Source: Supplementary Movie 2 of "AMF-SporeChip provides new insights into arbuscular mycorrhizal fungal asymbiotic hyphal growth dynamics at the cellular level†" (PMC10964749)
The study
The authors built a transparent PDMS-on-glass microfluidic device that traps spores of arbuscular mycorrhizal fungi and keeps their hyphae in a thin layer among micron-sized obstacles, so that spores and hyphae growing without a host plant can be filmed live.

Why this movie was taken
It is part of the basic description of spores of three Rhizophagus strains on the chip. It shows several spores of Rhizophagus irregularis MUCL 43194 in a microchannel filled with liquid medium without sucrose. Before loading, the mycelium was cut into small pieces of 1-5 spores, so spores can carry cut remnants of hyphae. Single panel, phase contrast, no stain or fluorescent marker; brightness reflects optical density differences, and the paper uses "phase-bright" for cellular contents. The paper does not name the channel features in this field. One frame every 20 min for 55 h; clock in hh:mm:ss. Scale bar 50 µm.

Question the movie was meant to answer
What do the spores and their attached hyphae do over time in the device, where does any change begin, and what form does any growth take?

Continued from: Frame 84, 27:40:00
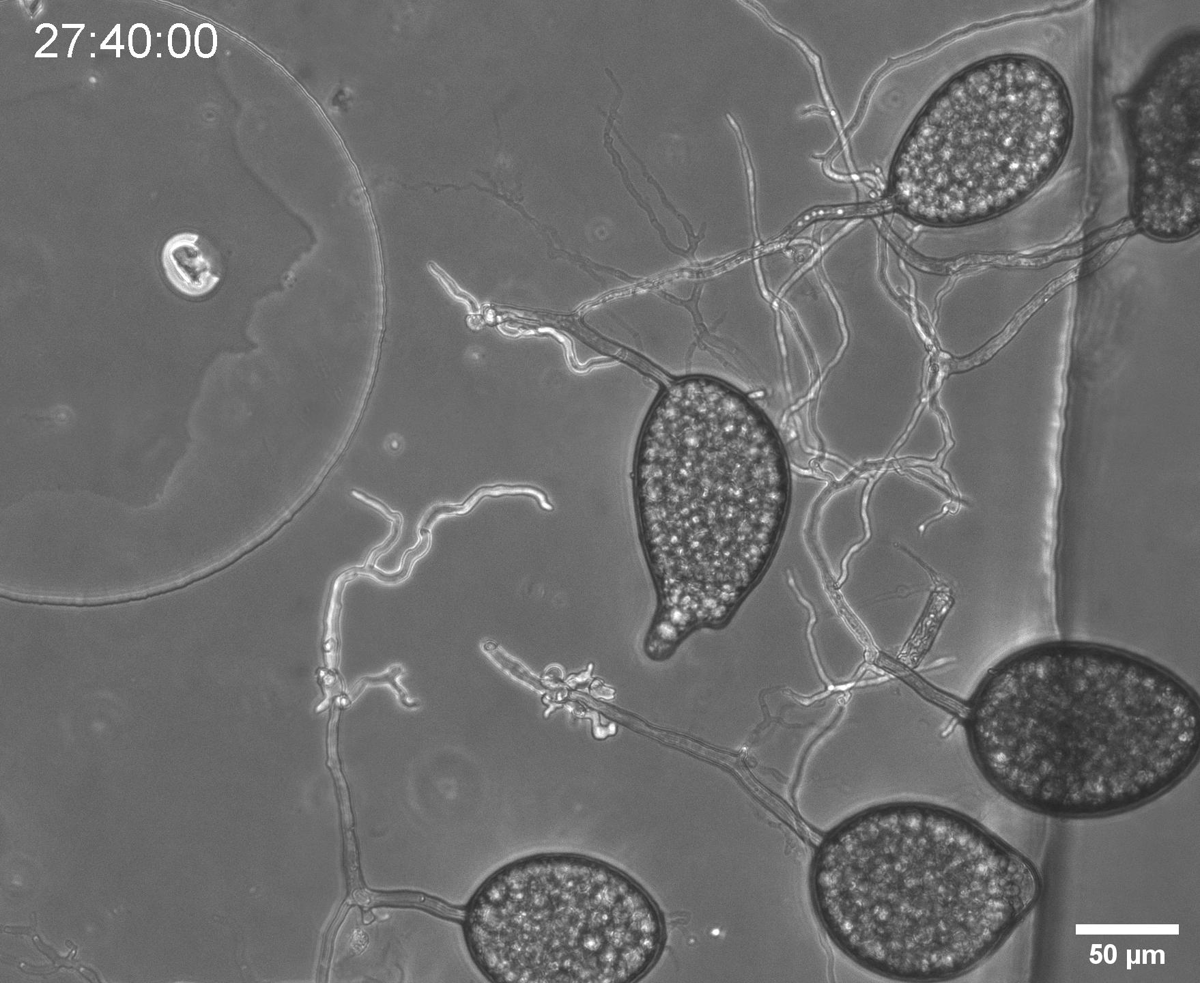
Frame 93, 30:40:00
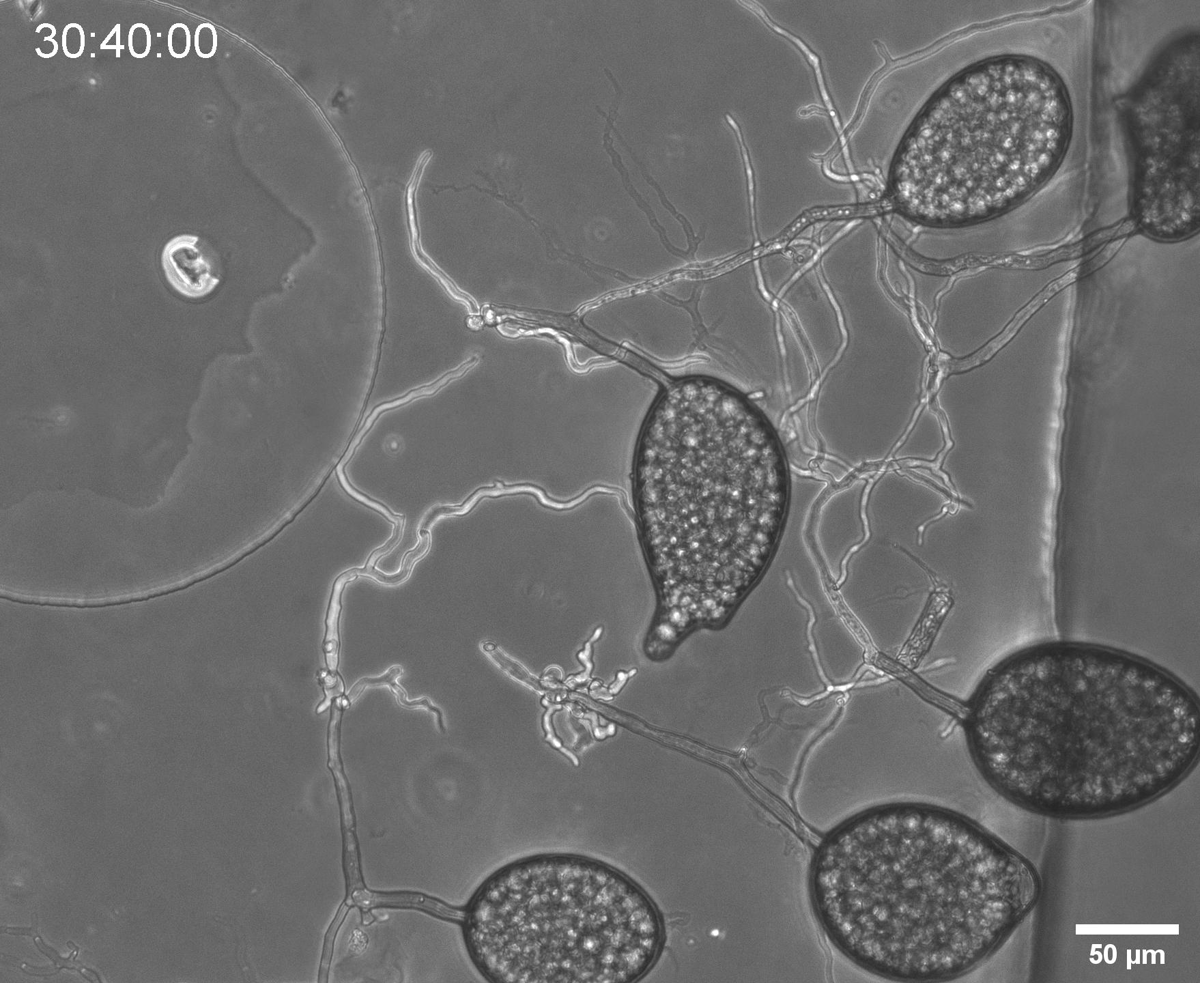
The fungus is sustaining several apices at once, and their fates on contact differ. The lower-left spore's main tip corrects its sharp turn, showing the earlier deflection was only temporary. It reaches the central spore's flank by about 29:20 (roughly 0.4 µm/min), bends along the wall and then shows no clear further advance. Adhesion, arrest or growth hidden by the spore are all possible, and entry through such a thick wall is unlikely.

Its side branch instead meets the round channel structure near 28:40, skirts it briefly and leaves at an angle, adding about 100 µm in 3 h. A physical barrier thus redirects this tip without stopping it, perhaps by shifting wall delivery within the apex.

The upper shared hypha's backward sprout emerges beyond the central spore's stalk by 29:20, confirming crossing rather than arrest there. Its outward tip gains nearly 60 µm, while the knobbly branches resume lengthening into several prongs, so their stall was a pause. The spores still look full.

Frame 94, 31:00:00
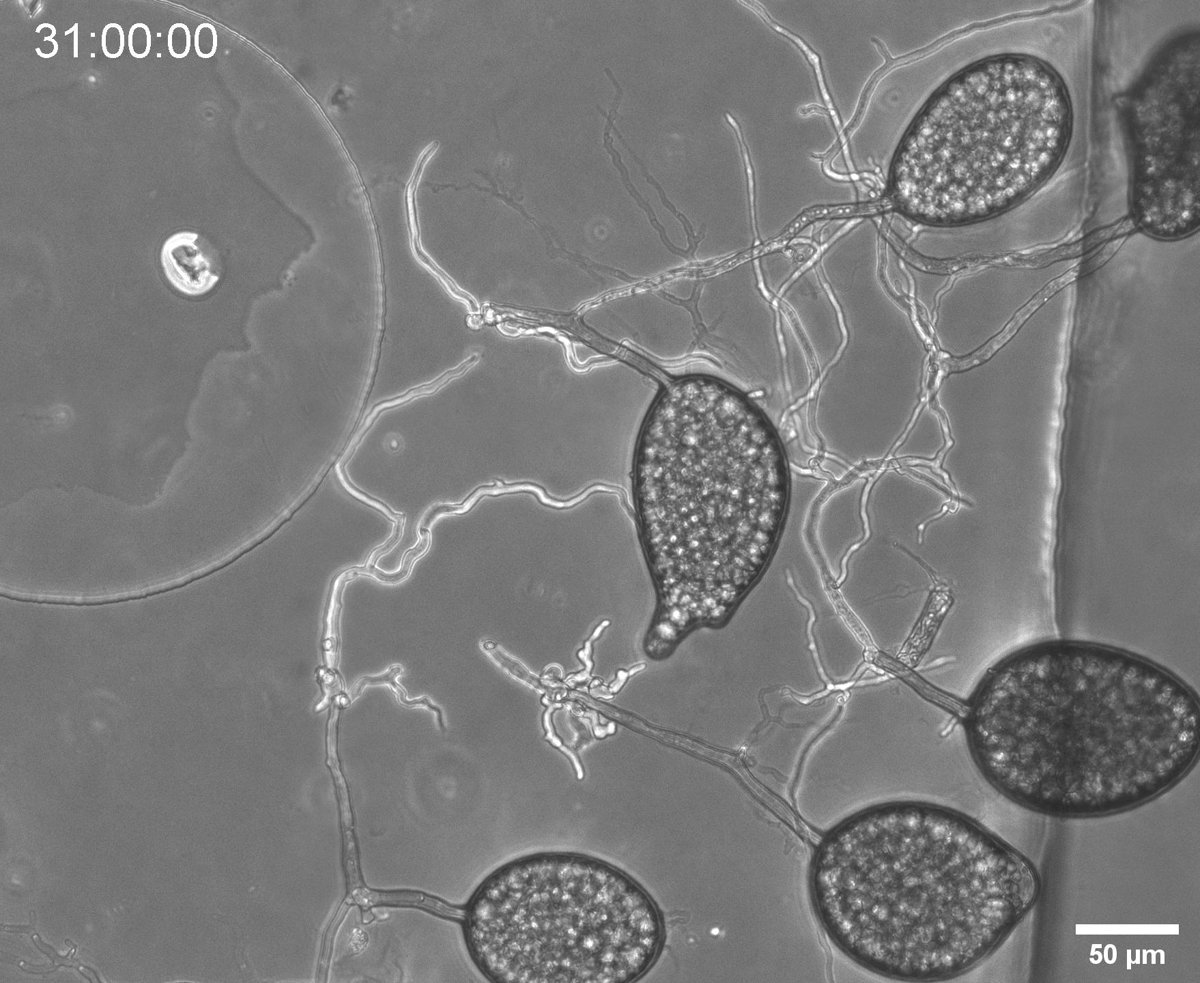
The fungus is now growing at only some of its apices. The lower-left spore's side branch, which had been adding roughly 10 µm per 20 min, shows no measurable advance after leaving the round structure, although nothing visible blocks it. Its sister tip also stays still against the central spore, so both leading apices of this fragment have paused. Polarised delivery of wall material has probably weakened at these tips, or supply may have moved elsewhere; 20 min is too short to call it permanent arrest.

The neighbouring knobbly cluster keeps growing, with several prongs each gaining about 4-8 µm. This rate, about 0.2-0.4 µm/min, is shared among short apices rather than given to one long explorer. The upper shared hypha keeps growing at both ends: its outward tip adds about 5 µm and curves slightly, and its backward sprout adds about 8 µm along the shoulder of the central spore. The older network among the edge spores is static, and spore contents show no visible depletion.

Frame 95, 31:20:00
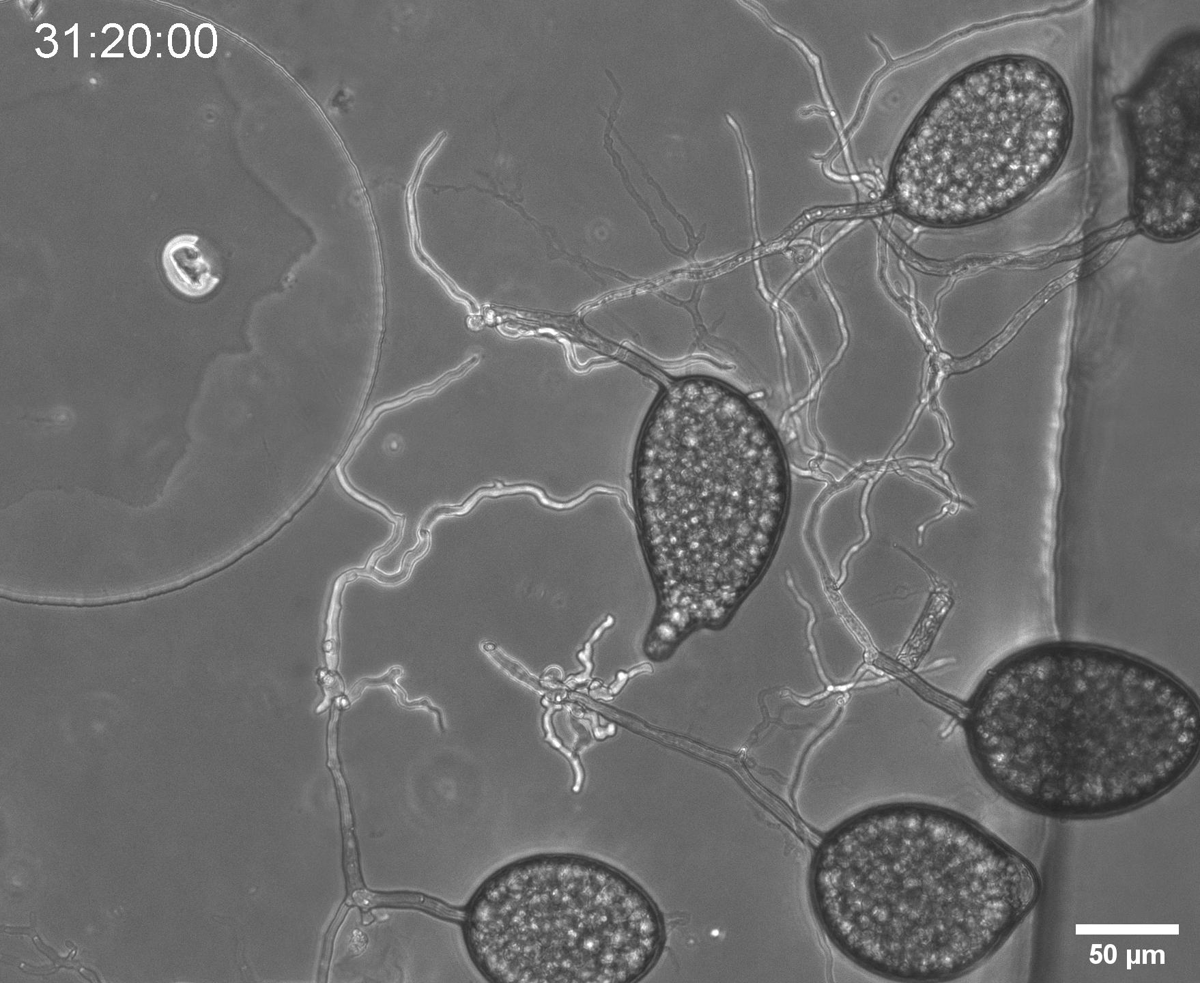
Growth stays confined to the two fragments that were already active, so the pause in the lower-left spore's hypha now looks more like a real stop than a brief hesitation. Its main tip against the central spore, its side branch beyond the round structure and the branch near the wound all hold their positions for a second interval. Because one of these apices lies in open medium, contact alone cannot explain the stop. A fragment-wide drop in supply or turgor is possible, but neither is visible here.

The upper shared hypha meanwhile extends at both ends, its outward tip and its backward sprout beyond the central spore's stalk each gaining about 7 µm (roughly 0.35 µm/min). In the knobbly cluster, the downward prong adds about 6 µm and others slightly less, one of them now almost at the central spore's rounded protrusion, though contact is not clear. The network among the edge spores is static, and the spores remain full.

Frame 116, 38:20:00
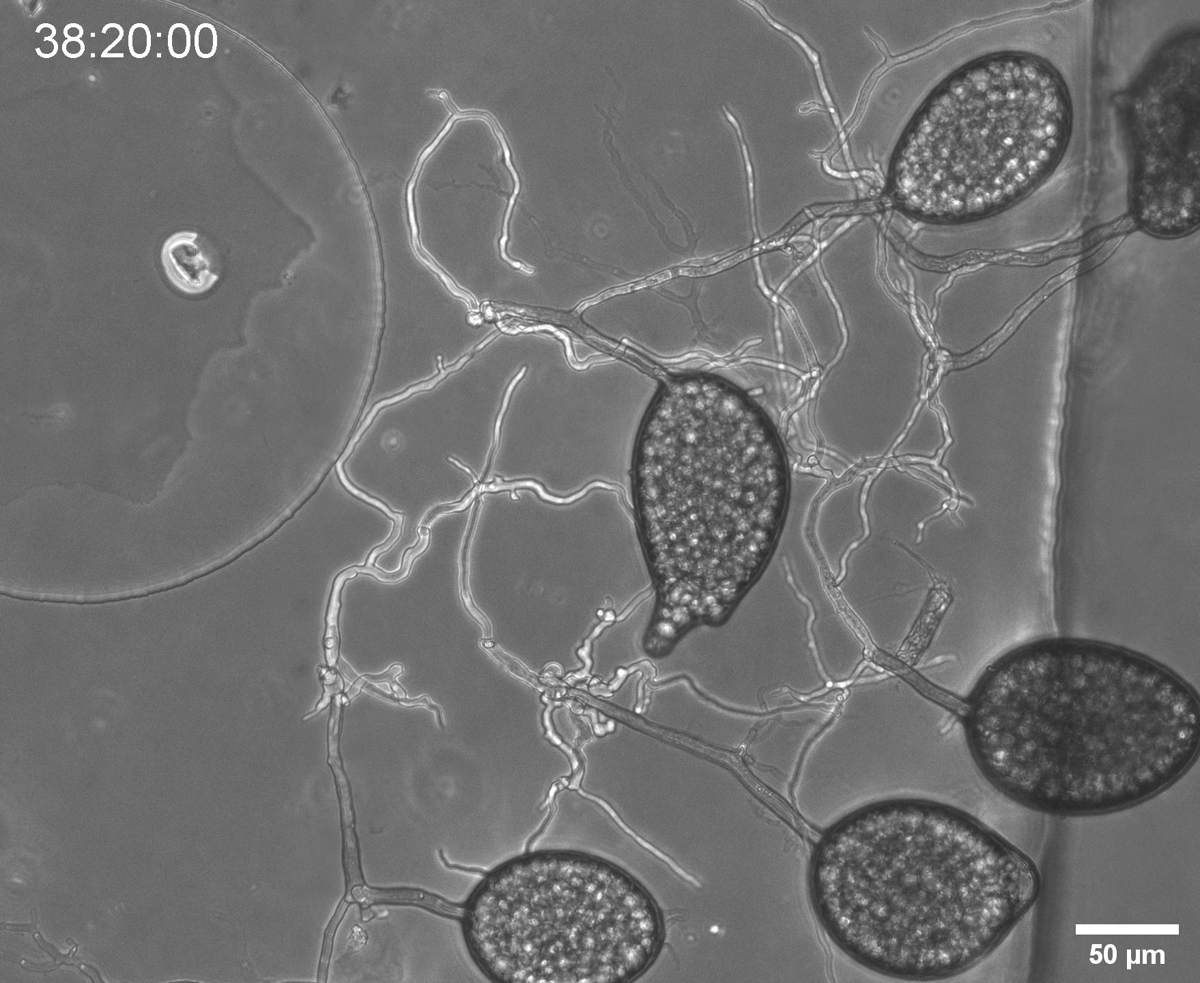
The pause has ended, and fragments that grew separately are meeting. The lower spore's cut-end tip, idle since about 20:20, restarts from its old stopping point at about 33:00. It adds about 140 µm (roughly 0.5 µm/min), crosses the lower-left spore's hypha by 37:00 and continues, so any septa in that stretch did not permanently disable it. Its knobbly branches also become explorers: one runs to the central spore's shoulder by 34:20 and disappears against the wall, another passes that spore's protrusion and meets the edge network by about 37:20, and a third descends, forks and reaches the lower-left spore.

The lower-left spore's side branch resumes after 34:40 and reaches the shared hypha's wound by about 36:00, so I was wrong to lean toward a real stop. The shared hypha's backward sprout meets the edge network by about 34:00, and a further branch appears behind its tip by 38:00. Its outward tip hooks back, adding about 110 µm, with a new branch at the bend.

Some contacts may be anastomoses, but shared cytoplasm is not shown. Spores still look full, so reserves are probably not yet limiting.

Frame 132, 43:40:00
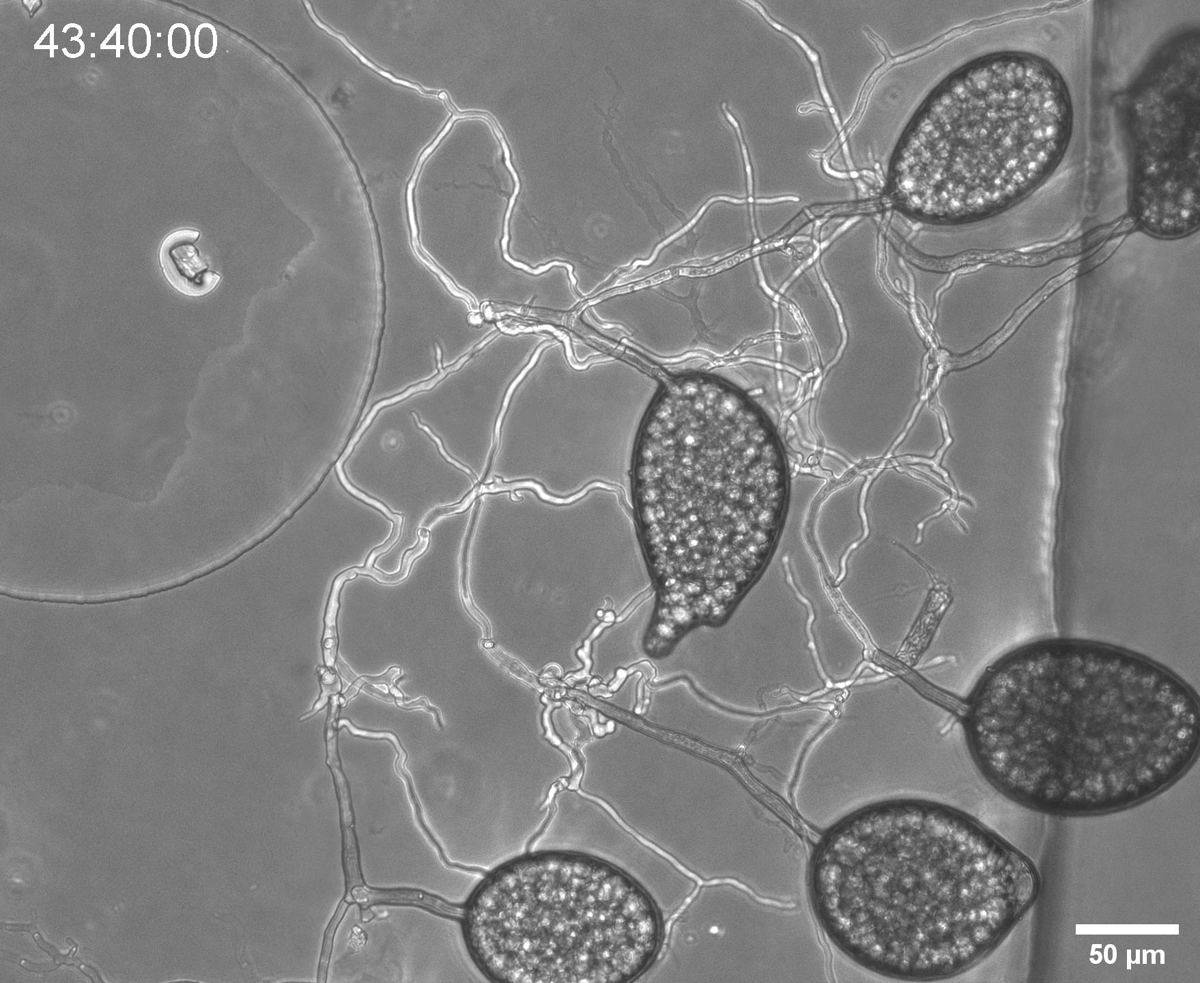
The lower spore's cut-end fragment is now the chief explorer, weaving the others together; most of its tips cross what they meet. Its leading hypha reaches the shared hypha by about 39:20. A tip in line with it emerges beyond by 40:00 and adds about 100 µm (roughly 0.5 µm/min), crossing the upright branch after 42:40. The unbroken pace favours crossing over fusion followed by new branching.

Another hypha leaves the lower-left spore's flank, probably the descending branch that skirted its wall, and meets that spore's old hypha by about 42:00. Its sister stalls just short of its own parent spore after 41:00, while a branch behind it reaches the lower-left spore.

The shared hypha's hooked tip loops back to its parent by 42:00, possibly self-fusion, though a short hypha later appears beyond and could be its continuation. The branch at its bend grows out of view, adding roughly 80 µm. The spores remain visibly full.

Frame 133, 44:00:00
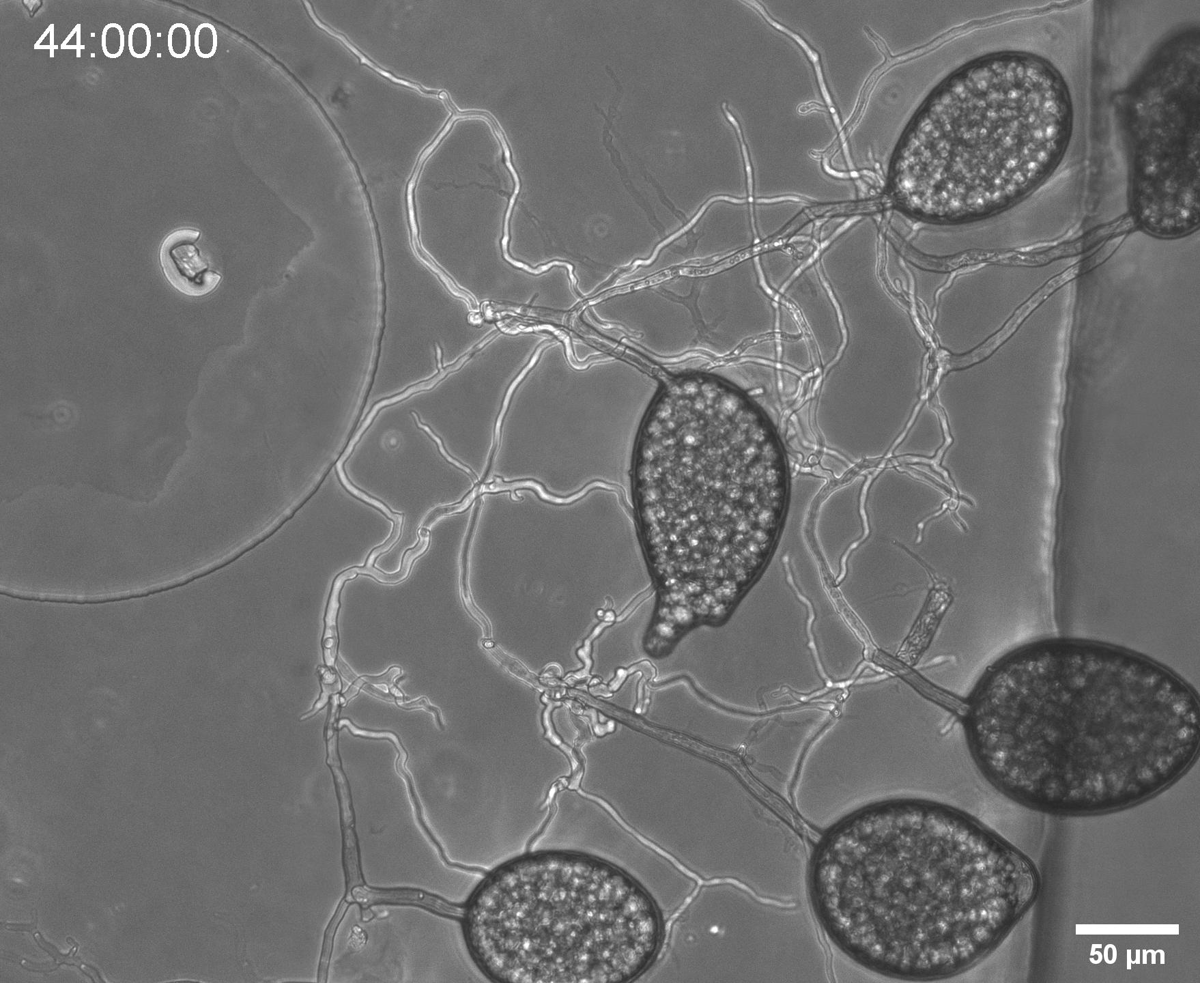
The lower spore's leading tip keeps exploring and now turns toward the upper spore. After crossing the upright branch it adds about 8 µm in these 20 min (roughly 0.4 µm/min) and bends down to the edge of that spore's stalk. Contact with the upright branch therefore neither stopped nor lastingly slowed it, which again favours crossing there over fusion.

The short hypha that had appeared beyond the shared hypha, in line with its self-contacting loop, also gains about 5 µm toward the central spore's stalk. It is probably the loop's tip carrying on beneath its parent. On the shared hypha's branch that has left the field, a new bud just shows at its side, so established wall is still being opened for new apices.

Most other tips hold their positions, including the one lying just short of its parent lower spore. Growth is thus uneven among apices rather than stopped. The existing hyphae keep their contents, and the spores remain densely filled. Small differences in the globule pattern inside the spores could reflect internal movement or slight refocusing.

